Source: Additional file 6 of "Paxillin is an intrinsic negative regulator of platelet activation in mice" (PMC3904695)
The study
The authors lower paxillin in mouse platelets by transplanting bone marrow cells carrying a lentiviral short hairpin RNA into irradiated mice, then test platelet function in vitro and in living animals.

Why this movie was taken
It is the control for the in vivo laser experiment. The recipient mouse (C57BL/6J marrow) carries platelets from marrow transduced with a control hairpin vector, which also expresses GFP in platelets. A mesenteric arteriole of the anaesthetised mouse is filmed by resonance scanning confocal microscopy (100x objective). Injected labels: Texas Red-dextran (red, fluid inside the vessel), Hoechst 33342 (blue, nuclei), and Dylight 488 anti-CD42b (green, platelets; GFP may add to the green). Injected hematoporphyrin produces reactive oxygen species under laser irradiation (405, 488 and 561 nm). Single panel; scale bar 10 µm. A four-field clock runs from 00:00:00:09 to 00:08:18:07; its units are not explained and the frame interval is not stated.

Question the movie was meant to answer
How do platelets carrying the control hairpin behave in the vessel during laser irradiation, and do they accumulate, where and how much?

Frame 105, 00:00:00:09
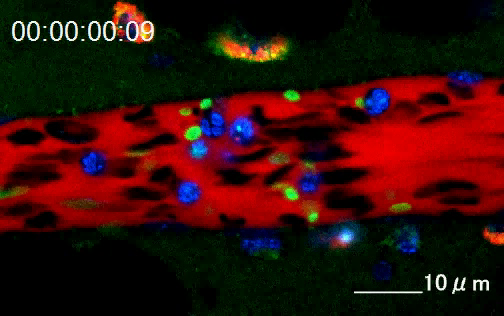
The mesenteric arteriole is still an open, perfused tube at the start, carrying mostly separate platelets and no thrombus. Texas Red-dextran fills a lumen roughly 15–20 µm wide and stops sharply at the wall, so the endothelial barrier looks intact to this tracer. Red cells exclude the dextran and appear as dark shadows, many stretched along the vessel axis, consistent with flow, although one frame cannot prove movement. Hoechst marks rounded, often lobed leukocyte nuclei in the lumen and flatter nuclei along the wall, probably endothelial or mural. Outside, a few cells containing dextran-like signal are probably macrophages that took up tracer.

The platelets, marked by anti-CD42b (GPIbα) with possible GFP, are small, scattered bodies. A few lie beside leukocytes or near the wall, but whether they are attached or passing cannot be judged yet.

Normally, healthy endothelium keeps platelets quiescent. Here, laser-excited hematoporphyrin should generate reactive oxygen species that injure or activate the endothelium. In other work, platelets then tether through GPIbα and von Willebrand factor and aggregate through activated αIIbβ3 integrin, to whose signalling paxillin is linked. These control-hairpin platelets should retain paxillin, giving the baseline response for comparison with knockdown.

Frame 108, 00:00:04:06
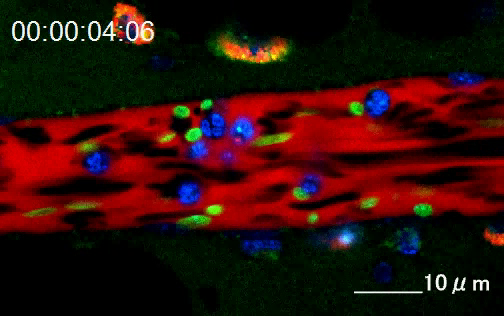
The arteriole is still carrying flowing blood, and a few platelets and several leukocytes are being held against that flow. Red-cell shadows are rearranged and most CD42b-marked platelets change position or are replaced, so most platelets are passing through. Sampling is too sparse to trace flow direction.

Three platelets stay put: one beside the leukocyte cluster, one near the adjacent wall and one near the opposite wall. They are probably tethered, perhaps through GPIbα–von Willebrand factor or, beside leukocytes, P-selectin–PSGL-1; the labels cannot tell which. Other platelets next to leukocytes come and go, so touching there is often brief.

The luminal leukocytes also keep nearly the same places, which settles the earlier doubt: they are arrested, probably on endothelium above or below the optical section. Surgical handling could have activated this endothelium before the laser did.

No growing aggregate has formed, and dextran remains inside the vessel, so any photochemical injury has not yet caused visible leakage or thrombosis.

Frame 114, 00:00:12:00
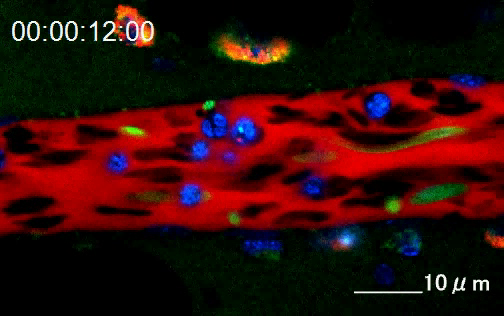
The arteriole still carries free-flowing blood, and platelet holding looks mostly temporary. Of the three platelets that were tethered at first, only the one against the wall above the leukocyte cluster keeps its place. The one beside the cluster leaves; another briefly occupies that spot, then it empties again. Near the opposite wall, a bright platelet creeps along the vessel and is then lost from view. This is compatible with short-lived GPIbα bonds that slow platelets without firm integrin-mediated arrest, but the labels cannot show the bonds.

Most leukocytes hold station, while one slides about 2–3 µm along the vessel, suggesting slow rolling or crawling. It moves the same way as the creeping platelet, perhaps giving the flow direction.

The long CD42b-positive ribbon curving beside a red-cell shadow is probably a passing platelet distorted by line scanning, not a fibre or aggregate. Platelets are not accumulating, and dextran stays inside the vessel.

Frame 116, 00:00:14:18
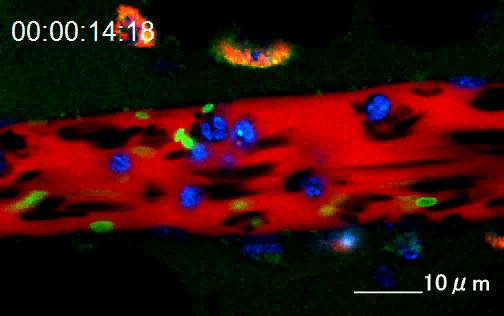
The arteriole still has no thrombus, but the leukocyte cluster has caught or slowed platelets again. A bright, two-part CD42b-positive body now touches the cluster's edge. It is either two platelets in contact or one distorted by scanning, and a single view cannot show whether it is firmly held. Arrested leukocytes could provide P-selectin–PSGL-1 or Mac-1–GPIbα contacts and slow the flow locally, but that is a guess. Earlier platelets at this cluster left, so retention is the test.

The platelet at the wall above the cluster remains the one persistent attachment. Elsewhere platelets have been replaced, and the long ribbon has vanished, supporting its reading as a passing platelet. Red-cell shadows have also rearranged around a larger plasma gap, so blood is still moving. The leukocytes hold their places, with no further clear sliding.

The lumen keeps its width and the dextran stays inside, so neither constriction nor leakage is evident.

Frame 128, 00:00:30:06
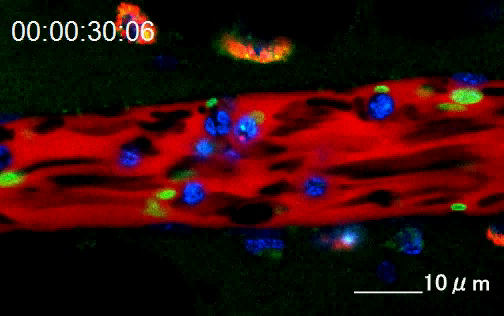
The arteriole is still letting its platelets go. The two-part CD42b-positive body at the leukocyte cluster is soon lost, so it failed the retention test and was only briefly slowed or passing. Platelet numbers swing from almost none to a brief crowd, including a new ribbon, and back, which fits uneven delivery by flowing blood rather than accumulation.

Only the platelet at the wall above the cluster stays throughout. It has gained no neighbours, so it is not visibly recruiting others, as an activated platelet releasing ADP and thromboxane might.

Several platelets now lie along that same wall farther along, one beside the solitary leukocyte and a bright group beneath a flat wall nucleus. Red cells tend to push platelets toward the wall, so this may be chance margination or new tethering; both sites were empty just before.

The luminal leukocytes stay arrested, except the one beside the cluster, which creeps about 1 µm, slow enough for crawling on endothelium. Dextran stays inside and the lumen stays open.

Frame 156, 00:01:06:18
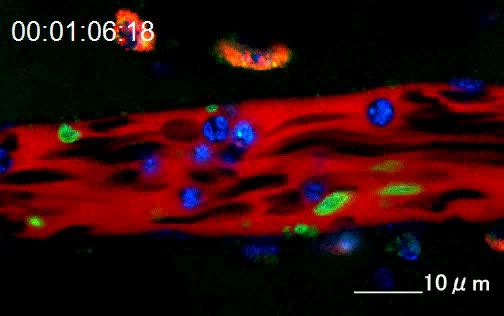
The arteriole has gained what look like two further lasting platelet attachments, while most platelets still pass through. Midway through the interval a CD42b-positive platelet appears on the wall opposite the leukocyte cluster and stays, with a small neighbour now beside it. Behind it, close to a low leukocyte in the lumen, a faint platelet-sized body holds one place almost throughout, perhaps lying partly outside the section. Either could be firmer integrin-mediated arrest on endothelium locally changed by ROS, or on exposed von Willebrand factor; the small neighbour may be only brief. The original attachment above the cluster persists, still alone.

The platelets beneath the wall nucleus and beside the solitary leukocyte soon disappeared, so they were margination or brief contacts, not new tethering. Platelets repeatedly touched the cluster's edge, but none is held there now. The large elongated platelets in the lumen are new and unproven.

One leukocyte advances steadily, about 3 µm toward the cluster, while the others hold station. Such slow progress fits integrin-dependent crawling better than rolling. Dextran remains inside and the lumen open: there is adhesion, but no thrombus.

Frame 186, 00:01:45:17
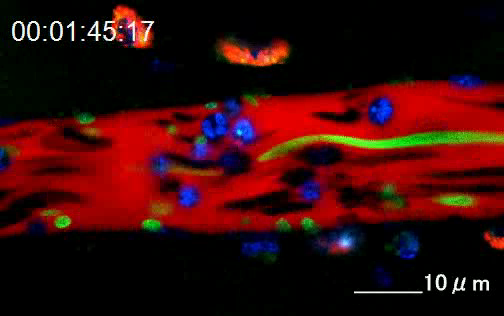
Control platelets are now starting to accumulate as a sparse, unstable foothold. A lone CD42b-positive platelet arrests on the far side of the lumen from the leukocyte cluster, and neighbours build it into a clump of two or three. By the end the clump is dimmer and seems smaller, through platelet loss, a shift out of the optical section or bleaching of its label. Such recruitment would fit early αIIbβ3–fibrinogen bridging, probably helped by released ADP and thromboxane, on ROS-altered endothelium.

The nearby wall attachment persists. Its first neighbour proved transient, but another platelet settled a few micrometres away and stayed. A further persistent contact appears against the wall beside the leukocyte cluster; the original one above it and the faint one near the low leukocyte remain.

Held platelets look compact, whereas the new ribbon, over 35 µm long, is far too long for a resting platelet and is probably one in fast flow stretched by scanning. Leukocytes respond too: one crawls about 2 µm more toward the cluster, and a new nucleus comes into view late on, on the row's wall, and creeps along it. Dextran remains inside and the lumen open.

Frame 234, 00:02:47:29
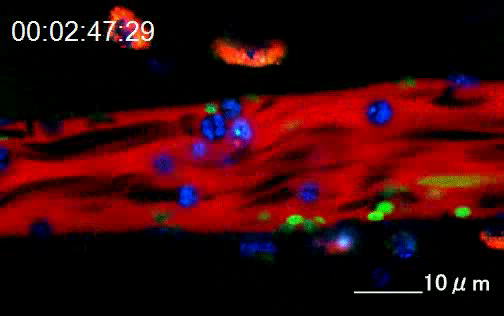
Control platelets are consolidating their foothold on the wall opposite the leukocyte cluster, but slowly and with much turnover. The two held CD42b-positive platelets there persist, and a third has settled a few micrometres away. Near the end, brighter platelets join this row, so it now looks like a small, loose group. The dim clump farther along survives while visitors attach and leave, and a bright pair now lies between it and the wall; whether they stay is untested. Behind the row, a brighter platelet settles at the faint contact near the low leukocyte and then dims in place.

Addition beside platelets already held suggests local recruitment, perhaps through ADP, thromboxane and αIIbβ3–fibrinogen bridges, although ROS-altered endothelium alone could favour the same sites. A brief crowd of platelets late in the interval mostly washed through, so delivery alone does not produce adhesion.

The contacts above and beside the leukocyte cluster remain, and a faint platelet persists on that wall farther along. The crawling leukocyte advances only about 1 µm, while another leukocyte nucleus appears on the cluster's own wall near the end. Red-cell shadows still rearrange, the lumen stays open and dextran remains inside: no occlusive thrombus.

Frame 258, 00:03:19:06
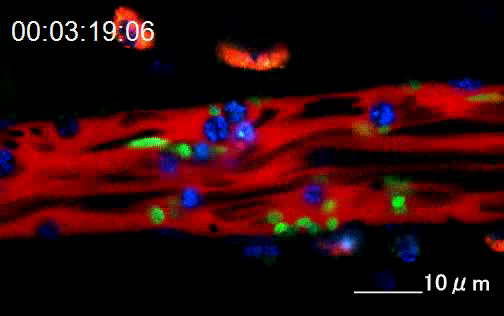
Control platelets are extending their foothold along the wall opposite the leukocyte cluster, still one platelet at a time. The row keeps its central CD42b-positive platelets, and midway through the interval one settles at each end and stays, making a loose group about 10 µm long. Growth at both ends fits short-range recruitment by released ADP and thromboxane with αIIbβ3 bridging, but could also trace a patch of ROS-altered endothelium.

Behind the row, another platelet creeps about 2.5 µm along the wall and stops beside the faint contact that has been held near the low leukocyte, now much the brighter of the two. This could be translocation on GPIbα before firm arrest, and it makes that site a second small nucleus of adhesion.

The dim clump farther along does not keep the bright pair. A different platelet soon takes that place and a contact persists there while visitors come and go, one showing a ring-like rim of CD42b as expected for a surface label.

The older contacts around the leukocyte cluster remain; platelets newly touching its edge and the solitary leukocyte are untested. Crawling has nearly paused. Red-cell shadows still rearrange, and dextran stays inside an open lumen.

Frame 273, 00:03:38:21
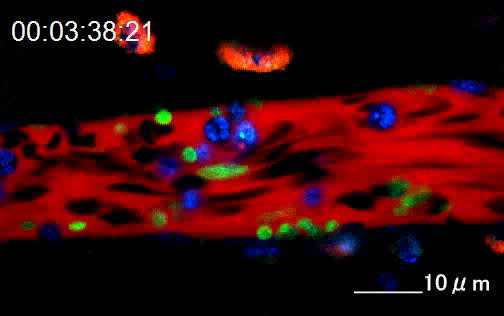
Control platelets are holding and slightly extending their foothold opposite the leukocyte cluster while blood keeps streaming past. The row keeps its core of CD42b-positive platelets; the looser one on its lumen side leaves at once, and a bright new one appears at one end late in the interval. Held platelets therefore still seem to favour new neighbours, though whether this one stays is untested. The clump farther along survives but spreads into a dimmer, looser group of perhaps three or four, as if its bonds are still rearranging or it is partly out of the section. The platelet that crept up beside the low leukocyte stays where it stopped, which supports firm arrest after translocation.

The contact on the solitary leukocyte lasted briefly and then detached; those at the cluster's edge washed off, and a different platelet now sits there. On the near wall beside the cluster, a round, bright platelet has kept its place through the last moments, a possible new arrest.

Some red-cell shadows near the walls end as shorter, separate cells, but they are no shorter than in many other moments, so slower flow cannot be inferred. The lumen stays open and dextran inside.

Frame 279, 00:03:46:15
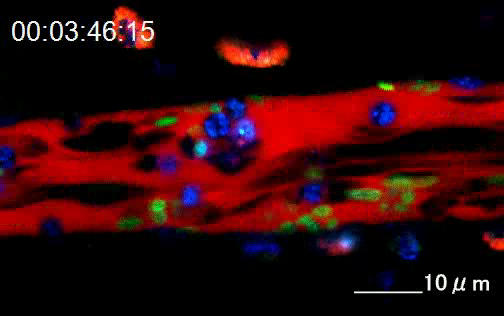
Control platelets are keeping their foothold but adding little to it. The row's CD42b-positive core stays. The newcomer at its end, or a replacement, lies about 2 µm closer to the core midway, but no distinct bright platelet remains there at the close; translocation followed by detachment would fit. The clump farther along loosens into a partial ring around a dextran-excluding area, and at the end elongated platelets lie over it, perhaps only passing.

The round platelet on the near wall beside the cluster is replaced by others, so it was not a lasting arrest. The platelet at the cluster's edge creeps about 2 µm until it overlaps a leukocyte nucleus, suggesting heterotypic adhesion, perhaps through P-selectin–PSGL-1, though they could lie at different depths.

A crowd along the near wall washes through. Red-cell shadows are long or short from one moment to the next, the usual variation in this vessel, so flow continues without sign of lasting obstruction. The lumen stays open and dextran inside.

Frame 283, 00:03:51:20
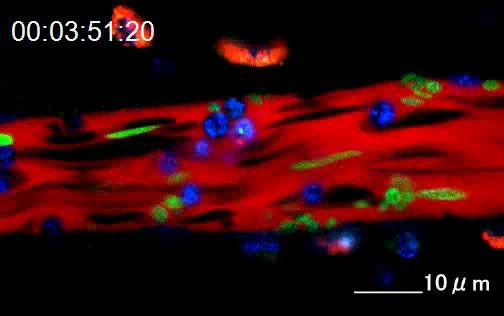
Control platelets are now aggregating at two sites, although the vessel is still far from blocked. The loose clump downwall of the row tightens into a rosette of about four or five CD42b-positive platelets, roughly 5 µm across. Its bright, ring-rimmed member and nearest neighbours hold their places to the end, so growing αIIbβ3–fibrinogen bridging is probable. Red-cell shadows briefly curve around it, suggesting that it protrudes into the stream. The elongated platelet at its edge may only be passing.

On the opposite wall, beside the flat wall nucleus past the solitary leukocyte, a faint group becomes three distinct platelets, then four or five. A faint platelet had already been held at this spot for some time, so the new ones may be recruited by it, although ROS-altered endothelium could also catch them; their durability needs testing.

The row keeps its core but loses a lumen-side platelet. The platelet overlapping a leukocyte nucleus has gone, so that heterotypic contact was brief. Long red-cell shadows keep rearranging, and dextran remains inside an open lumen.

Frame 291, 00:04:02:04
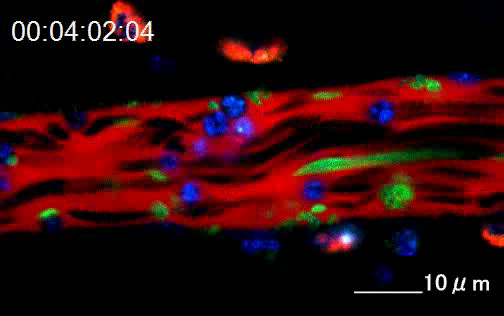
Control platelets are consolidating the rosette rather than enlarging it. The elongated platelet at its edge leaves at once and a later visitor is also lost, but the CD42b-positive core stays and draws in its trailing member. It ends as a rounder body, still about 5 µm across, with less distinct platelet borders. Tightening αIIbβ3–fibrinogen contacts and actomyosin contraction could do this, the step where paxillin-linked integrin signalling might matter, though rotation or a focal shift could mimic it.

On the opposite wall, the group beside the flat nucleus sheds its lumen-side platelets immediately, yet two or three against the wall remain throughout, so this site now holds a durable foothold, smaller than it first looked. The row keeps its core while bright newcomers come and go, and visitors to the leukocytes detach.

Red-cell shadows become long, closely packed streaks by the end, with another stretched platelet ribbon, so blood still streams past. Dextran stays inside an open lumen.

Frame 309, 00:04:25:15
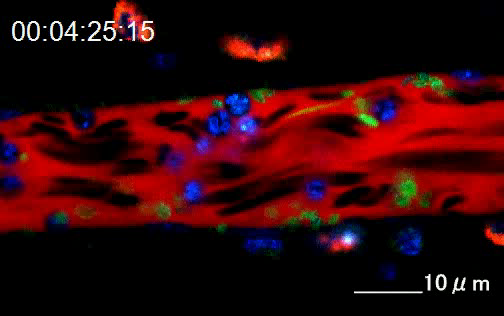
Control platelets are keeping all three footholds, but recruitment and loss nearly balance, so thrombus growth has stalled. The rosette changes shape, and two or three bright CD42b-positive platelets lie against it for a moment before they leave. Its core survives, ending narrower and looser, with a small platelet separated beside it. Since the compact form did not last, rotation or a focal shift explains its earlier rounding at least as well as contraction. The core probably has firmer αIIbβ3–fibrinogen bonds than late arrivals, which may detach before their integrins fully activate.

The row holds one bright recent arrival for most of the interval and then loses it, though its dim wall-side members stay. On the opposite wall, the group beside the flat nucleus persists.

Platelets twice overlap the leukocyte above the row, then vanish. Another reaches the solitary leukocyte and is joined by a brighter one at the end; their retention is untested. Red-cell shadows keep rearranging without a clear change in length, so blood still flows, while the lumen stays open and dextran inside.

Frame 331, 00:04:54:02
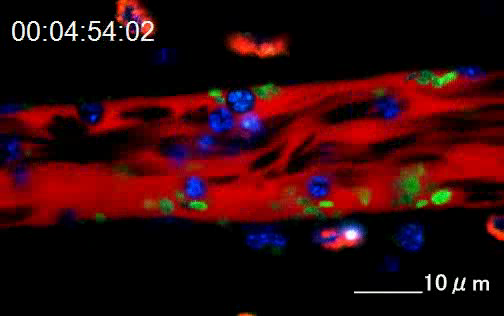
Control platelets are holding all three footholds, but the thrombi still gain little because newcomers leave about as fast as they arrive. The rosette's core persists while elongated platelets touch its edges and go. On the opposite wall the three-platelet group beside the flat nucleus stays compact throughout, so its αIIbβ3-dependent adhesion is probably firm. The row's dim members also remain, as does the dim contact near the low leukocyte behind it.

The two platelets on the solitary leukocyte slide around its lumen side, then detach, again a brief heterotypic contact. A large platelet held against the underside of the low leukocyte also goes, and another takes its place. At the close, bright platelets lie against all three footholds and near the cluster; their retention is untested.

Held platelets are consistently dimmer than arrivals. Bleaching is likely to contribute: a stationary cell outside the vessel has lost about three fifths of its signal in the platelet channel since the start, whereas freshly delivered platelets stay bright. Activated platelets can also shed CD42b, as known elsewhere (PMC6806620). Dimming need not mean platelet loss.

Red-cell shadows keep rearranging, leaving a plasma-rich strip along the row's wall at the end. The lumen remains open and dextran inside.

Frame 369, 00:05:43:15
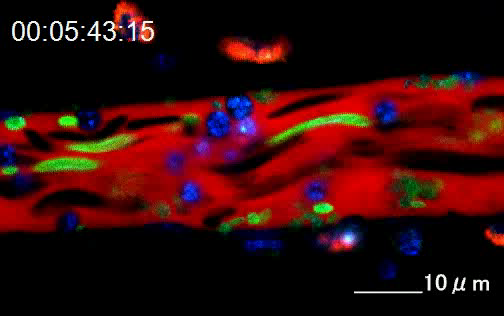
Control platelets are gaining wall contacts again, mainly by starting a new foothold rather than enlarging the old thrombi. On the row's wall, between the row and the clump near the low leukocyte, a CD42b-positive platelet settles, creeps about 2–3 µm along the wall, then stops and gains neighbours, leaving a loose string about 8 µm long. Creeping before stopping fits GPIbα translocation followed by integrin arrest; local recruitment through αIIbβ3–fibrinogen or wider ROS-altered endothelium could explain the neighbours.

The rosette loses its bright visitor at once but keeps its core, ending open and lobed, with one newcomer at its base. On the opposite wall, a bright platelet stays in the group beside the flat nucleus, shifts slightly and dims among its neighbours, supporting bleaching or CD42b shedding after retention. Two more touch its lumen side late, then leave.

The row's dim core persists as brighter platelets exchange, the last one staying to the end. Two round platelets near the leukocyte recently held on the opposite wall stop there late; their durability is untested. Changing red-cell shadows and stretched platelets show continuing flow, with dextran inside an open lumen.

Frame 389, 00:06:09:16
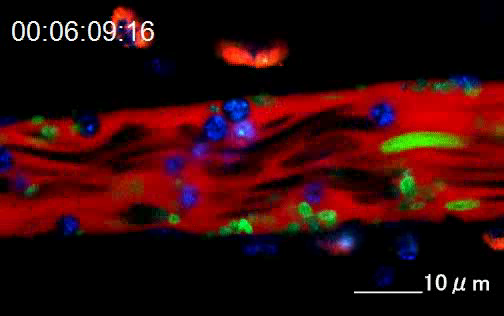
Control platelets are now gaining slightly more than they lose. The new string on the row's wall passes its retention test: its CD42b-positive members stay, brighter neighbours join midway, and one end closes into a compact group about 5 µm long while the other fades. Recruitment through secreted ADP and αIIbβ3–fibrinogen bridging is probable.

The row holds its bright platelet for most of the interval. A second arrests beside it for a while, then detaches, and another sits on the lumen side at the close. The rosette's dim core gains a bright platelet on its stream-facing side, still there at the end, whereas nearby elongated bodies are probably passing. On the opposite wall the group persists and seems to add a member beneath the flat nucleus.

Near the leukocyte recently held on the opposite wall, the platelet touching it leaves, but one a few micrometres away stays and dims. In the lumen beside the low leukocyte, the old dim contact persists with a hazy CD42b patch next to it, perhaps platelets lying above or below the section. Stretched red cells keep rearranging and dextran stays inside, so these scattered small thrombi do not block flow.

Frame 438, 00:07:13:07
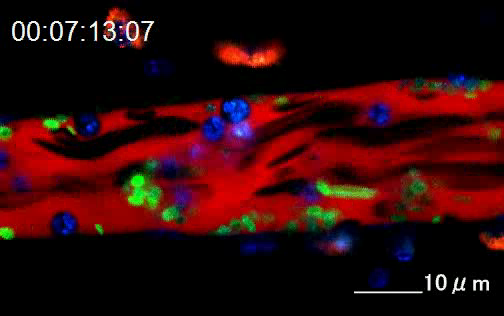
Control platelets now build their fastest-growing aggregate so far, in the lumen beside the low leukocyte, where a dim contact and a hazy CD42b patch had been held. One bright CD42b-positive platelet settles there early, stays and dims; then, in the second half of the interval, several join within about 15 s and form a chain beside that leukocyte. The chain then folds into a compact cluster of about four, roughly 5 µm across, with the platelet nearest the leukocyte still at its edge. A long quiet hold followed by rapid recruitment suggests that held platelets had become activated, with αIIbβ3–fibrinogen bridging helped by released ADP and thromboxane. The cluster is probably anchored on endothelium above or below the section, or to leukocytes.

The older thrombi persist with little growth. The rosette sheds visitors, but its stream-facing bright member seems to stay and dim, again favouring bleaching or CD42b shedding. The string's compact group loosens slightly; the row and the group beside the flat nucleus remain. A bright platelet beside the newer leukocyte on the opposite wall also stays late. The stretched platelet at the row is untested.

Red-cell shadows keep rearranging around these thrombi, so flow continues, with dextran inside an open lumen.

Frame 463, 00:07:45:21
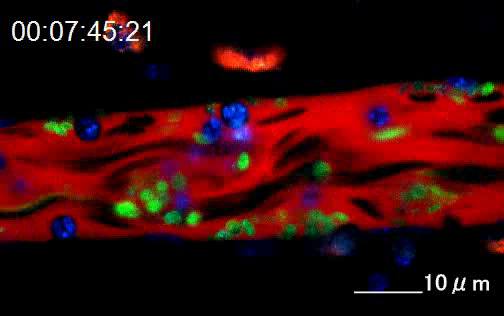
Control platelets hold the aggregate beside the low leukocyte, now the largest in view, but hardly enlarge it until new platelets reach both ends at the close. Its CD42b-positive core stays, dims and loosens, covering about 24 µm² of the section throughout. With the late arrivals, about seven platelets, including the earlier wall-side neighbour, form a group roughly 11 µm across. The core is retained, but the arrivals are untested. Platelets bound in flow could recruit others through ADP, thromboxane and αIIbβ3–fibrinogen bridging, although loosening suggests that these bonds remain weak or rearranging.

The platelet beside the leukocyte on the opposite wall stays and appears to gain a neighbour. The flat-nucleus group keeps a bright member, while an unlabelled, dextran-excluding body, probably a red cell, lingers beside it. The row soon loses its stretched visitor, and the string persists. The rosette ends flatter and more diffuse, without clear gain.

Platelets near the solitary leukocyte exchange quickly; the one below the leukocyte cluster is untested. Red-cell shadows stream around the aggregates, with dextran inside an open lumen.

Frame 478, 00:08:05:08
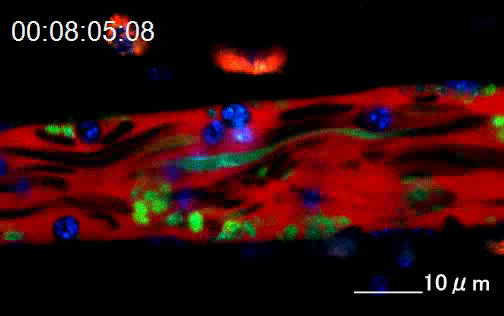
Control platelets are keeping their thrombi and gain little. The aggregate beside the low leukocyte holds its core of about four CD42b-positive platelets and the dim neighbour beside that leukocyte. Its two latest arrivals differ: the one on the side away from the string stays and creeps about 2 µm into the core, where it is retained, while the one toward the string holds for about 8 s, then leaves and is replaced late on. A retained core with an exchanging edge fits firm αIIbβ3 bonds inside and weakly activated platelets outside; the creeping platelet shows that an arrival can be drawn in.

The rosette fades to a dim centre with few distinct members, through loss, bleaching or CD42b shedding. The pair beside the leukocyte on the opposite wall stays, as do the row, the string and the flat-nucleus group. Past that group, on its lumen side at the end of the field, two bright platelets hold together, a probable new attachment.

The long ribbon also carries Hoechst-channel signal, so it may be a passing leukocyte with a platelet, stretched by scanning. Red-cell streaks keep rearranging, and dextran stays inside an open lumen.

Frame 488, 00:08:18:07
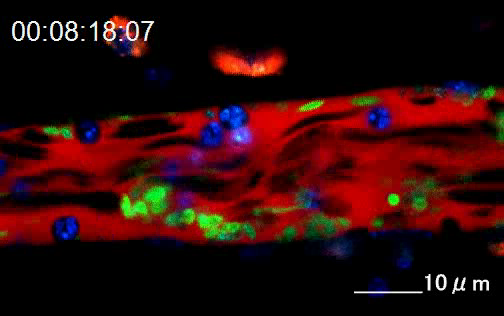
Control platelets add to their thrombi again as the recording ends. A bright CD42b-positive platelet between the aggregate and the string stays put, moving less than 1 µm, and others arrive beside it in steps, filling the gap to the string and leaving a compact bright group. The aggregate beside the low leukocyte keeps its core and gains bright members late. Together they now form a nearly continuous chain about 19 µm long. Addition beside held platelets favours recruitment by ADP, thromboxane and αIIbβ3–fibrinogen bridging, although the latest arrivals are untested.

A round platelet stops beside the rosette and creeps about 1 µm toward it, perhaps translocating before firm arrest. A ring-rimmed member reappears in the rosette, so its fading was not complete loss.

The row and opposite-wall footholds persist, while the long ribbon passes. Red-cell shadows still rearrange and dextran stays inside an open lumen: the control ends with several small, non-occlusive thrombi. How paxillin contributes requires the knockdown comparison.

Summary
Control platelets respond by slow, reversible adhesion. At 00:00:00:09 the arteriole carries mostly single CD42b-marked platelets past already arrested leukocytes. Early contacts are mostly brief, apart from one near the cluster and, from about 00:00:30:06, a faint one near a low leukocyte in the lumen. From 00:01:06:18 to 00:03:46:15, platelets settle opposite the cluster, forming a loose row and a separate clump. The clump becomes a rosette by 00:03:51:20, while a foothold grows near the flat nucleus on the other wall around a platelet held there earlier. Gains and losses nearly balance until about 00:04:54:02. A new string appears by 00:05:43:15, and between about 00:06:40 and 00:06:55 a larger aggregate forms quickly at the low leukocyte. By 00:08:18:07 these two make a nearly continuous chain about 19 µm long.

This sequence fits ROS-altered endothelium capturing platelets through GPIbα, then ADP, thromboxane and αIIbβ3–fibrinogen bonds retaining them, although none of these molecular steps is shown. Red-cell shadows keep rearranging and the lumen keeps its width, so flow continues.

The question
The movie answers the descriptive question clearly for this section of one vessel: control-hairpin platelets accumulate during irradiation, slowly and without occlusion. Most lie along the wall opposite the leukocyte cluster, with smaller groups on the other wall. Platelets held in the section cover about 5 µm² at 00:01:06:18, 13 µm² from 00:01:24 to 00:02:47:29, 21–32 µm² from 00:03:07 to 00:05:33 and about 60 µm² after 00:06:55. This is a minimum, because one section misses depth and the label dims. The clock's last field behaves like thirtieths of a second, giving about 8 min 18 s, with a distinct view about every 2 s.

The paper's companion knockdown movie shows far more accumulation: thrombi on both walls leave only a narrow channel, covering at least five times the control area by the same measure near the end. So the control is the restrained response, in line with the view that paxillin limits αIIbβ3 activation (PMC4501753). One vessel each cannot prove this, and irradiation as the cause needs unirradiated vessels.

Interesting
1. Leukocytes also gather. New nuclei appear on the row's wall from about 00:01:36 and on the cluster's wall from about 00:02:45, creep in the same direction and remain at 00:08:18:07. Endothelial activation could recruit them, with platelets perhaps helping. Creeping makes a mere focus change unlikely; the cause is unknown. Leukocyte markers, platelet depletion or P-selectin blockade would test this.

2. Held platelets become dimmer than arrivals, as at 00:05:43:15. Bleaching probably contributes, since a stationary cell outside the vessel loses about three fifths of its platelet-channel signal by 00:04:54:02 while passing platelets stay bright. ADAM17 might also shed GPIbα (PMC6806620), limiting further capture. A second, non-shed platelet label, ADAM17 inhibition and lower laser exposure would separate these.

3. Single platelets can sit dim for minutes before a site grows: the contact near the low leukocyte is held from about 00:00:30:06, yet its neighbourhood expands sixfold within about 20 s near 00:06:50. A local activation threshold could explain this; platelets growing into the section from above or below could too. Calcium or P-selectin reporters, P2Y12 inhibition and image stacks would test it.

